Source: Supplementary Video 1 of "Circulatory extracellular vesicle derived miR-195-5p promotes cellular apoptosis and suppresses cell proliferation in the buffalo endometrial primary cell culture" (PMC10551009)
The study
The authors isolate extracellular vesicles from the blood plasma of water buffaloes (Bubalus bubalis, Murrah), measure selected microRNAs carried by them in pregnant and non-pregnant animals, and test one of these microRNAs in cultured endometrial cells.

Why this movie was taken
It is part of the characterization of the vesicle preparation by nanoparticle tracking. Vesicles were precipitated from the plasma of three randomly chosen animals, irrespective of pregnancy status, pooled, and diluted 1:100 in PBS. No cells are filmed. The instrument was a Malvern NS300 with a 488 nm laser; the sample was fed by a pump set to a constant 5 µl/min. Single greyscale panel: bright spots are particles in the liquid; no fluorescent label is described, so the signal is presumably scattered laser light. The methods give five measurements per sample and videos of 30-60 s; which measurement this is, the frame interval and the scale are not stated. No clock or scale bar is visible.

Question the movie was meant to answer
Are individual particles detectable in the preparation, and how do they move and differ in appearance over time?

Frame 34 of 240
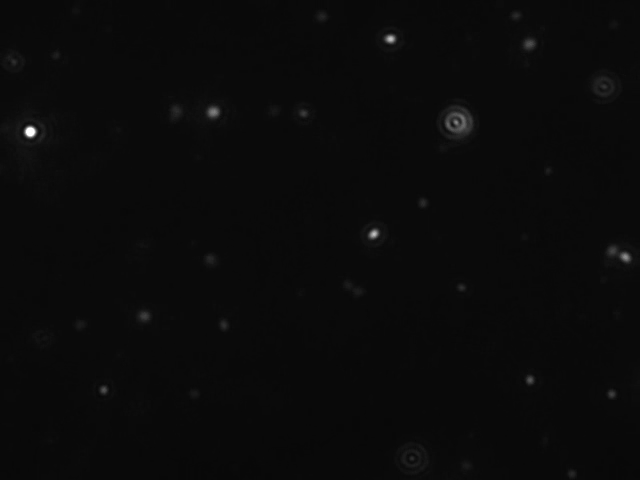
The particles here come from buffalo plasma, where cells such as platelets, blood cells and endothelium normally shed extracellular vesicles: membrane-bound packets, typically tens to hundreds of nanometres across, that carry proteins and RNAs, including microRNAs, to other tissues. In this study the vesicles matter as possible carriers of a pregnancy-related message to the endometrium, but this pooled sample disregards pregnancy status and can only test the preparation itself. Suspended in PBS, they have no motility; water molecules should jostle them, smaller ones faster, while the pump carries all of them along. Tracking separates that jitter from the flow to estimate hydrodynamic size.

In this frame the preparation is dispersed, with a few dozen separate particles and no large clumps. They scatter very unequally, from one intense spot to barely detectable ones, which suggests a mixture of sizes, since scattering rises steeply with diameter, though composition and uneven illumination also contribute. The ringed particles lie out of the focal plane, so their ring width is not their size. Two touching spots may be an aggregate or merely neighbours at different depths. Scatter cannot identify vesicles: precipitation from plasma also brings down lipoproteins and protein aggregates, so some of these are probably not vesicles. Motion cannot yet be judged.

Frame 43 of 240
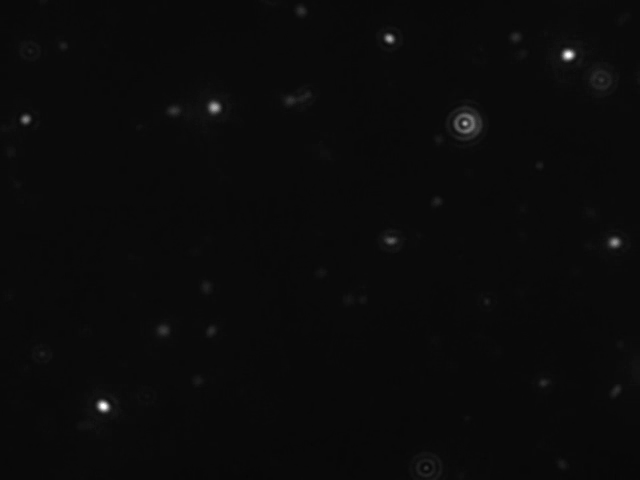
The particles are being knocked about individually by water molecules: over these nine frames neighbours take separate, zigzag paths, some in opposite directions, while others end almost where they began. Transport by the pump should give them a shared drift, but any such bias is weak here. The unequal displacements fit diffusion, yet chance also makes short tracks unequal, so no particle can be sized from this.

The two touching particles noted earlier merged in the image, drew well apart, then closed again, and the fainter one can no longer be told apart beside its neighbour, probably hidden in its glare. A bond would not let them part, so they are more likely neighbours than a firm aggregate; another pair has meanwhile come together, which need not mean binding. The brightest particle wandered to the field edge and dimmed abruptly (assuming the dim spot now there is the same one), whereas two others brightened. Particles probably also diffuse in depth, through the laser beam and focal plane; an irregular particle could flicker as it tumbles. Single-frame brightness is therefore a poorer guide to size than I suggested.

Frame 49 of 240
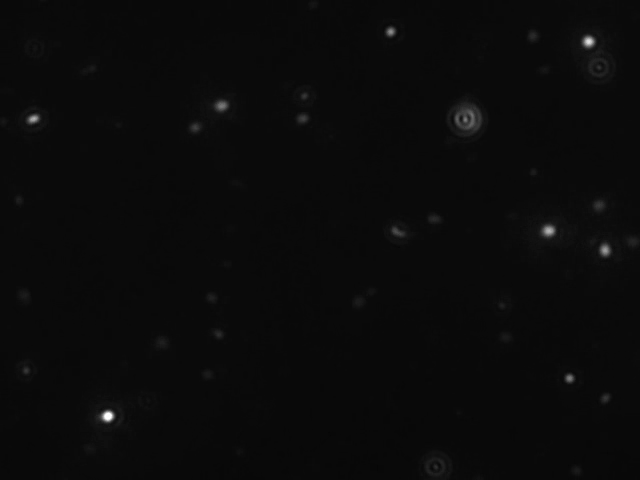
A particle that was barely detectable next to the pair now near one side of the field has come into view within the sample, not from the edge. It began as a faint haze and brightened over several successive frames into one of the strongest scatterers. This supports diffusion in depth: the particle probably rose into the beam and focal plane, since tumbling would more likely make it flicker.

The pair that had come together overlapped briefly and has now parted, one particle compact and the other ringed, so they were probably crossing at different depths rather than bound. One particle near the centre alternates between a rounded dot and a short streak, now curved, most likely because it moved during the exposure; such outlines are not vesicle shapes. Most particles I can follow have shifted slightly toward the same side, as slow pumping would produce, but individual jitter still outweighs it. The brightest ringed particle barely moved, perhaps because it is large, though the track is too short to tell.

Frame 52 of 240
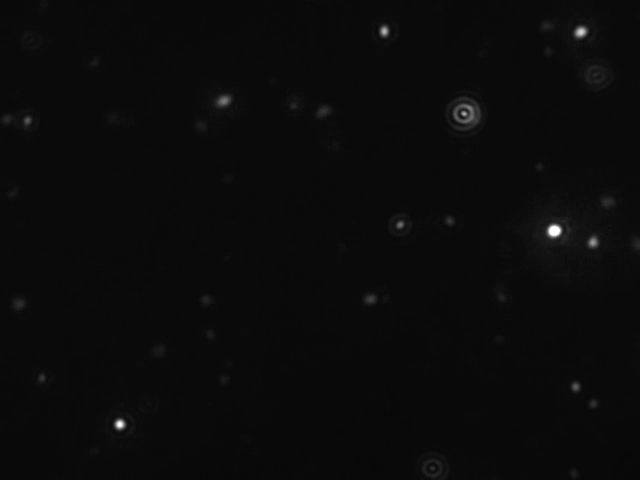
The particles keep wandering independently: over these three frames they scatter in all directions with no clear bias. That does not cancel the shared shift seen before, because a slow pump flow would move them less in three frames than the jitter does. Two neighbours in the same patch of liquid moved apart almost in opposite directions, which flow alone would not produce. The compact and ringed pair also separated further, as expected if they had only crossed.

The strong scatterer that came into view last time kept brightening, to nearly twice its earlier signal, and levelled off while barely moving sideways, whereas a particle near the opposite edge dimmed and stayed dim. Movement in depth through the beam and focus probably explains both, though rotation of an irregular particle remains possible. The curved streak has become a compact dot with a faint ring, supporting motion during exposure rather than a bent vesicle. The brightest ringed particle again moved little, consistent with large size but not proof.

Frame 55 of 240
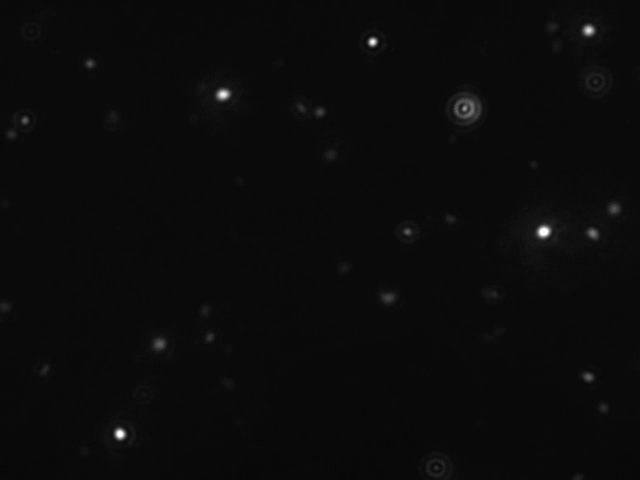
The suspended particles are probably exchanging in depth: as some enter the lit, focused layer, others leave it. At least three faint particles, well apart on one side of the field, brightened and stayed brighter, while the dim neighbour of a strong scatterer faded from view. Opposite changes happening together argue against a general change in laser power. Counts from such a preparation therefore capture only the particles detectable at that moment, and weak scatterers, perhaps including small vesicles, are easily missed.

Sideways motion is dominated by random steps, and so short an interval shows no clear shared drift. The most intense compact particle moved clearly farther than the brightest ringed one, while a dim particle beside a ringed one went out and came back, so brightness does not predict displacement over so few steps. Two neighbours drew closer, and another particle merged in the image with a faint companion; given the earlier crossings, overlap is likelier than binding. The pair near one edge shifted around each other without staying fixed, again suggesting separate particles.

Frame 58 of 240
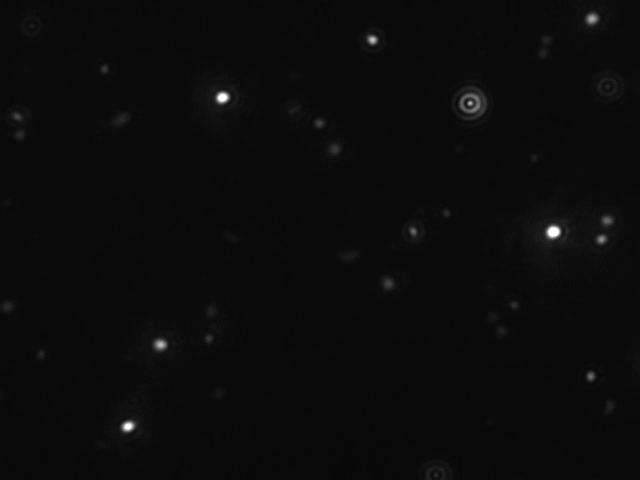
The particles are still diffusing independently, and close approach still does not make them stick. The left-edge pair continues to turn about each other, and the two neighbours beside the most intense compact particle have moved closer but remain separate. A faint smear nearby has resolved into at least two dots, one now sharper and farther away, so it was probably two weak scatterers overlapping rather than one elongated vesicle.

The most intense compact particle dimmed briefly and recovered while other strong scatterers stayed bright, which points to its own depth or orientation rather than the laser. Another, lower down, barely moved sideways yet brightened over the interval, while a faint ringed one near it faded out.

The brightest ringed particle moved about as far as the most intense compact one this time, but three frames say little. From frame 34 on, its frame-to-frame steps have had only about half the variance typical of the others, so it probably diffuses slowly because it is large. About twice as many particles shifted toward one side as away, as slow pumping would produce, but jitter still dominates.

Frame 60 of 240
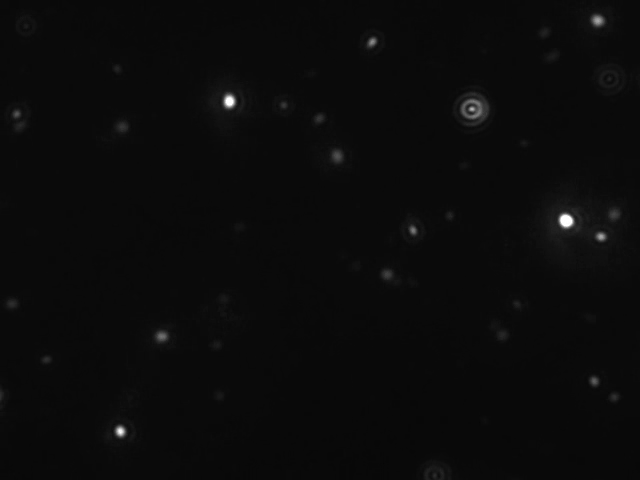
The particles remain driven by random water impacts, fast enough for some to move visibly within one exposure. The most intense compact particle took one of the largest steps in view and was briefly stretched along its path before rounding up, which directly supports motion blur and again shows that strong scatter need not mean slow diffusion. The outline of a strong scatterer near the upper edge is harder to explain: it became two-lobed, then oblique, with almost no net movement. Back-and-forth jitter probably caused this, but a turning doublet or irregular aggregate remains possible.

The two neighbours of the most intense particle have separated again, one dimming, while the left-edge pair drew closer yet stays distinguishable; neither shows binding. Several weak scatterers faded, including the smear I resolved into dots, as another appeared at the left edge. About twice as many particles shifted toward one side as toward the other. Averaged over all the steps since frame 34, that shared shift is only about a seventh of a typical random step, so several particles going the opposite way does not contradict a slow pump flow.

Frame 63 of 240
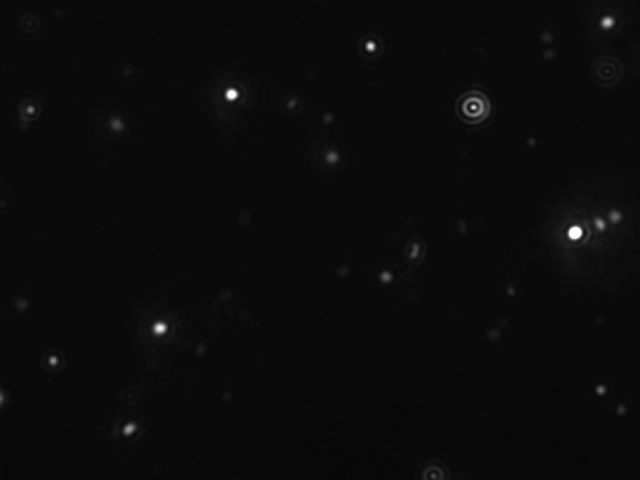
The suspended particles keep diffusing separately, and the doubtful two-lobed scatterer near the upper edge now looks less like an aggregate: it rounded up at once and stayed compact for three frames, so jitter during the exposure probably made the lobes. A particle near the centre supports this, taking the longest path I can follow and turning from a round dot into a bent streak along its direction of travel.

The most intense particle and its compact neighbour moved in opposite directions, bringing that neighbour close to a third, still distinct particle. Two particles near the lower edge travelled a similar way, but their spacing changed from frame to frame, so they are not rigidly joined.

Two scatterers on the opposite side brightened steadily, one gaining a ring, probably by moving in depth. About twice as many particles shifted toward the most intense particle's side as away from it. This strengthens the case for weak pump drift, though three steps cannot settle it.

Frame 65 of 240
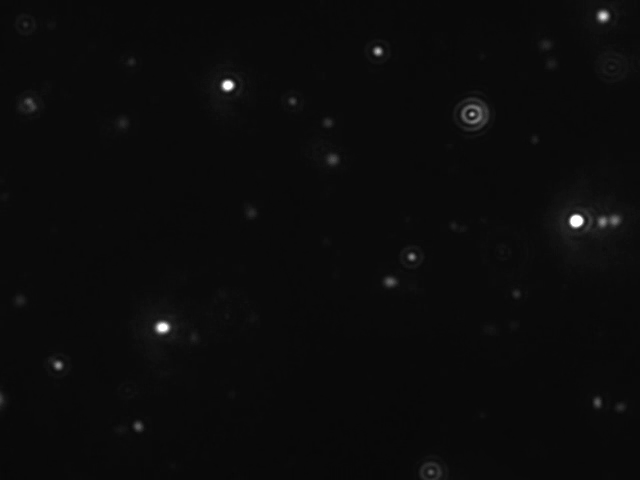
The particles are still diffusing independently, and over these two steps only slightly more move toward the most intense particle's side than away. That neither supports nor weakens slow pump drift, which would carry them less than one random step in so short a time. Near the lower corner on that side, one particle took one of the longest steps, stretching along its path, while its neighbour barely moved the opposite way; random water impacts explain that better than a shared current.

The bent streak near the centre became a compact, ringed dot at once and stayed so, again favouring motion blur over an elongated vesicle. The ringed member of the left-edge pair, by contrast, changed from compact to lobed with little net movement. Its companion probably overlaps it, but jitter or a turning aggregate would look the same.

The most intense particle's two neighbours now almost touch, which does not yet show binding. Several weak scatterers dimmed as a faint, widely ringed one appeared, consistent with continued exchange in depth.

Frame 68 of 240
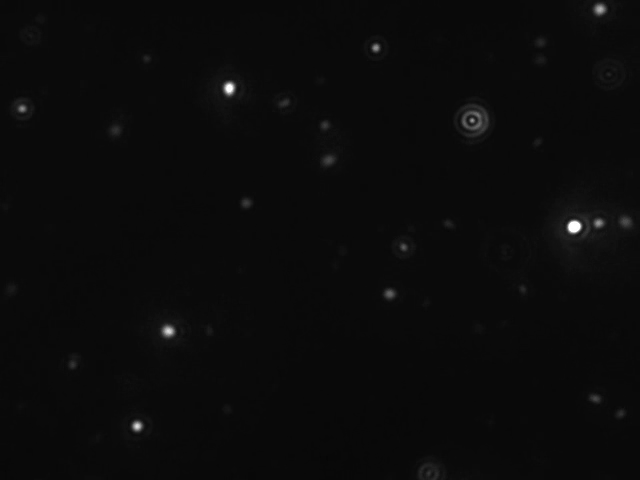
The particles continue to diffuse independently. Over these three steps most of those I can follow moved away from the most intense particle's side, opposite to the earlier bias. A steady flow cannot itself reverse, but it is so much weaker than the jitter that chance can outvote it over three steps; pooled from frame 34, the shift toward that side persists in both halves of the field.

The most intense particle's two neighbours, nearly touching before, separated progressively, so contact again left no lasting bond. The ringed member of the left-edge pair became compact within one step and stayed so, making a stable aggregate less likely than overlap or jitter. Two ringed particles, near the upper edge and the centre, each looked double for one frame and then rounded up; the first was elongated along its path, favouring movement during the exposure.

Near the lower corner opposite the most intense particle, one scatterer brightened and gained a ring while barely moving sideways, as another faded while travelling far. Depth exchange probably explains both, so sideways steps alone miss part of their motion.

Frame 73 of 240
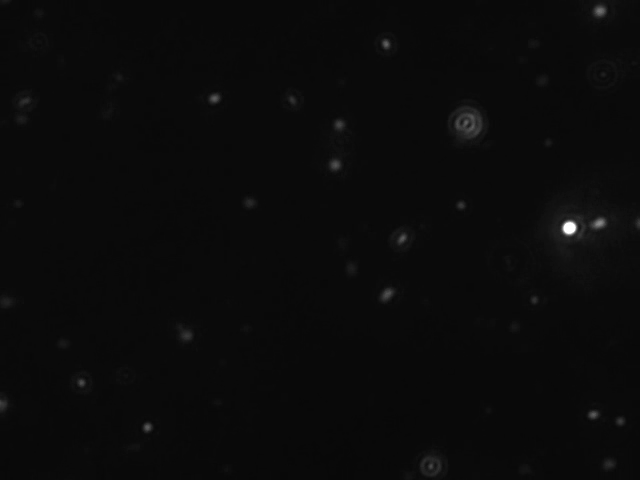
The suspended particles are leaving bright detection much as others enter it. Three strong scatterers on the side away from the most intense particle dimmed: one over several steps, one within the first two, and one abruptly to a smear, after which a weak companion showed beside it. That companion was probably hidden in the glare, though a turning aggregate is possible. The most intense particle stayed bright and a ringed one in the dimming region brightened, so movement in depth is likelier than a laser change.

Others entered sideways, across the left and lower edges. The most intense particle's near neighbour almost touched it, then moved off, again without binding, and a faint dot now lies apart from the left-edge ringed particle, favouring overlap there.

Sideways shifts are about evenly split between the most intense particle's side and the other. Over five frames the slow drift is small beside the jitter, so an even split is what chance can easily give.

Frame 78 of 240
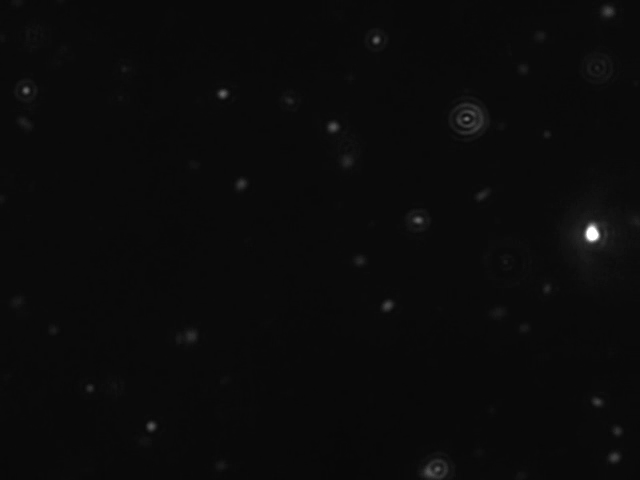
The most intense particle and its bright neighbour have come close enough to merge in the image, the nearest approach so far, but nothing yet shows binding. They closed over several frames while the neighbour swung from beside the intense particle to above it, so they were moving separately until the overlap. The glare would now hide a gap, and they may still lie at different depths.

The left-edge particles moved farther apart, weakening any case for a bound pair there. The weak companion I noted beside the smear stays close but has changed bearing, so either a turning aggregate or two neighbours would fit.

Depth exchange probably continues: of two central particles, the upper sharpened as the lower dimmed.

More than twice as many particles moved toward the most intense particle's side as away, and most also toward the upper edge. The sideways bias fits the slow pump drift; several went the opposite way, as jitter would make them.

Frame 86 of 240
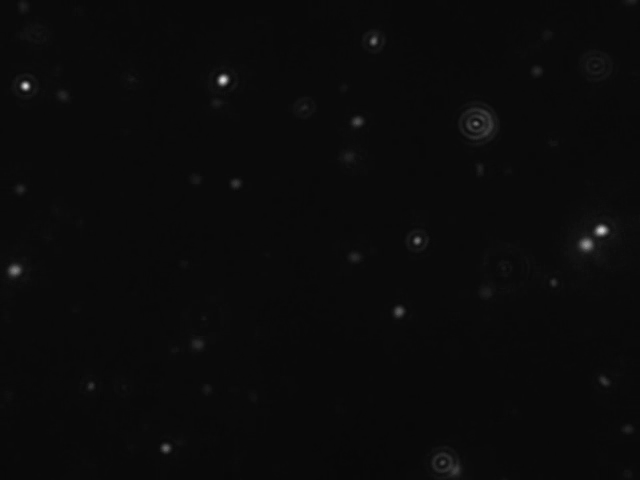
The two bright particles that had merged in the image have come apart, so even their closest approach left no lasting bond. Their overlapping image changed from two-lobed to a bright spot with a dimmer side, then a curved shape, before a dark gap opened and widened. Two particles diffusing past each other, probably at different depths, explain this better than an aggregate. Both are now less intense, so I can no longer be sure which was the most intense one.

The smear and its weak companion have also spread apart, which favours neighbours over the turning aggregate I left open. Near the left edge, the ringed particle's dim neighbour passed close, then wandered off.

Depth exchange probably continues: a left-edge scatterer brightened over several frames, an upper one more abruptly, while a central one flared and faded.

Most clear sideways shifts again favour the bright pair's side, the second such interval running, in line with slow pump drift. The upward bias did not persist.

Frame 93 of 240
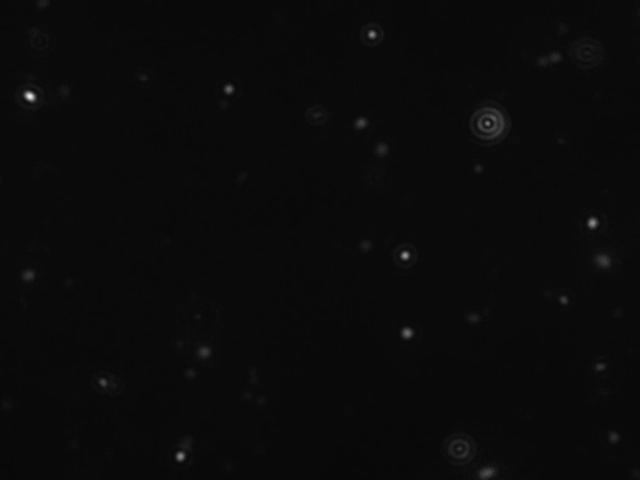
The bright pair, merged a few frames ago, is now clearly two particles diffusing separately: the gap widens while the lower one swings from one side of its neighbour to the other, which further weakens any case for an aggregate. Both end dimmer, the lower one hazy, probably by leaving the focused layer. The upper one was twice elongated for a single frame and then compact again, as motion during the exposure would produce.

A strong scatterer near the upper edge dimmed abruptly midway and stayed dim, and the left-edge one faded over several frames, while another at upper left stayed bright. Depth movement, or rotation of an irregular particle, explains this better than a change in laser power. A faint, widely ringed particle also disappeared, and the weak one beside the lower ringed scatterer moved clear of it.

About twice as many particles shifted toward the bright pair's side as away, the third such interval running, as slow pump drift would produce. Yet one weak scatterer left across the opposite edge, so diffusion can still outweigh it.

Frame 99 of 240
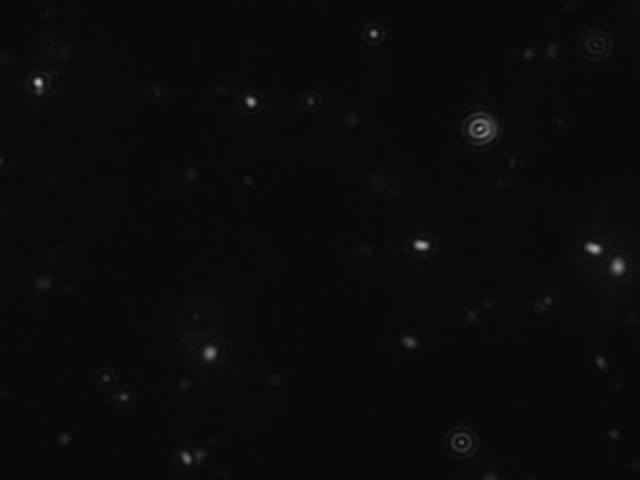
The particles are still diffusing separately, and the bright pair shows how freely their spacing varies: they drew together again until about midway, then parted slightly, with no sign of binding. The lower one, which I thought was leaving the focused layer, dimmed further but then brightened strongly, so it probably came back by diffusing in depth. Opposite that, a particle in the upper centre dimmed and spread into a faint, wide ring, which supports loss of focus rather than rotation.

Near the left lower corner, an overlapping image resolved into two ringed particles moving apart. At the lower edge, a weak companion swung around its bright neighbour at varying spacing, so a rigid aggregate is unlikely. The central bright particle looked like a dumbbell for one frame, rounded up, then stretched again at the end, which jitter during the exposure would produce.

Movement toward the bright pair's side predominates slightly, mainly among particles in the opposite half. A uniform pump drift should carry both halves, but over six frames jitter can hide it in one of them; pooled over all frames so far, both halves shift equally.

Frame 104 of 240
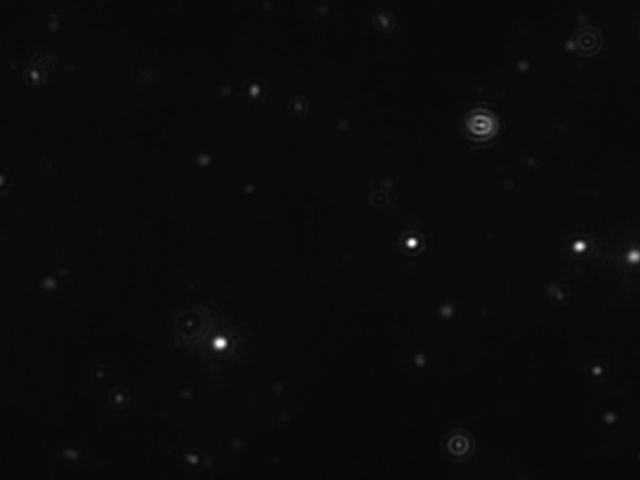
The particles are still diffusing independently, and the bright pair shows it clearly: its members moved in nearly opposite directions, almost doubling their separation as one reached the field edge in the first two steps and the other wandered back toward the centre. The inner one also stretched and dimmed for one frame, then became compact and bright again. Motion during the exposure spreads the scattered light, so some brief brightness changes I assigned to depth may be blur. The central dumbbell likewise rounded up at once and stayed mostly compact, making a stable doublet unlikely.

Longer changes still suggest depth exchange. The lower-left strong scatterer sharpened and brightened over several frames, while one near the upper left dimmed within about two and stayed weaker; opposite trends argue against laser variation.

Sideways shifts are now about evenly split. Slow pump drift does not show in every short interval, because over five frames jitter moves each particle several times farther than the flow does.

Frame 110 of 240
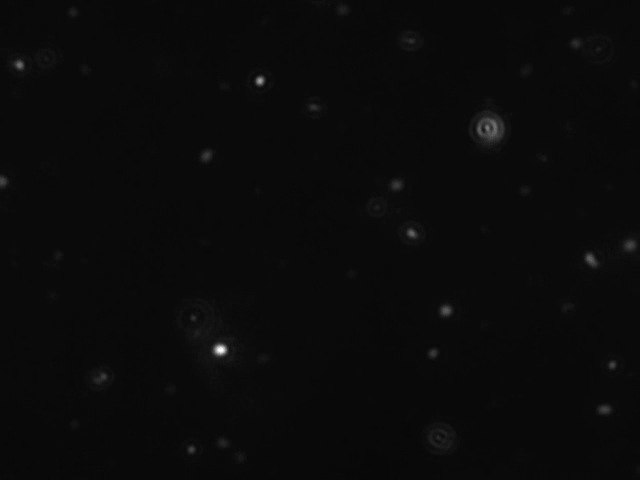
The particles are still diffusing individually, but a shared transport shows again beneath the jitter: more than twice as many moved toward the bright pair's side as away, in both halves of the field. That is how slow pump flow should look, even though several particles opposed it.

Two weak particles near the lower left converged over the first three steps and have since shared a two-lobed, ringed image. That could be a new doublet, but earlier mergers came apart, so overlap is likelier. At upper left, the overlapping bright and ringed particles separated clearly, and the lower-edge companion also left its neighbour, arguing against aggregates there.

The central strong scatterer faded gradually while the weak one above it brightened, as exchange in depth would produce. The bright pair's inner member alternated between stretched and compact, so its outline again probably reflects motion during exposure.

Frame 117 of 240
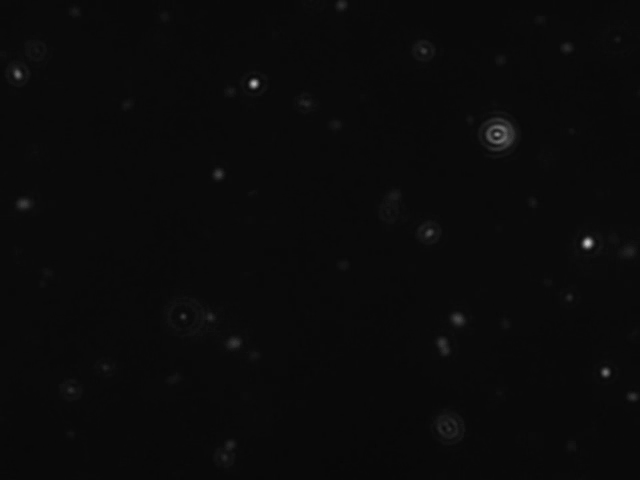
The particles are still diffusing independently, and the possible doublet near the lower left has failed the test: its two lobes opened into distinct dots by mid-interval, then moved well apart, so this was overlap. The upper-left ringed particle likewise came close to its bright neighbour and parted. A newly two-lobed scatterer, below centre on the bright pair's side, appears only in the last frame; overlap or jitter could explain it.

The strongest compact scatterer lost most of its brightness in at least two drops while moving little sideways. The upper-right ringed particle stayed intense and a compact one near that edge brightened, so movement in depth, or rotation, is likelier than a laser change. The lower-edge scatterer travelled toward the bright pair's side, becoming faint and ringed, probably defocusing.

The bias toward that side shrank to a modest excess, although several of the longer shifts still followed it, including a particle entering across the opposite edge. That is within what jitter can do to a weak, steady pump drift.

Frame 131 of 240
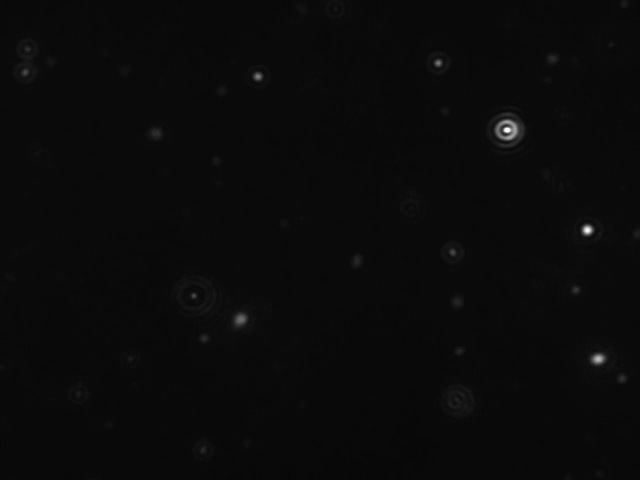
The particles are still diffusing independently, and the newly two-lobed scatterer probably was not a stable doublet: it became round within two frames, stretched in a new direction, rounded up again and ended as a faint dot. Jitter during the exposure explains this best, although a turning aggregate would also change shape.

The wide-ringed particle at lower left is the better candidate for an irregular particle. It nearly vanished, flared about ninefold, nearly vanished again and returned while other strong scatterers stayed lit. Its ring kept the same width through the bright and dim phases, so its depth changed little; tumbling therefore fits better than defocusing, although a shift at the margin of the beam could still do this. By contrast, the upper-right ringed particle's centre brightened steadily with little sideways movement, as a slow change in depth would produce; a scatterer below it also brightened, then stretched.

At lower left, a weak particle closely approached its brighter neighbour and left, again without binding. More particles shifted toward the bright pair's side than away, especially among the longer displacements, as weak pump drift beneath the jitter would produce.

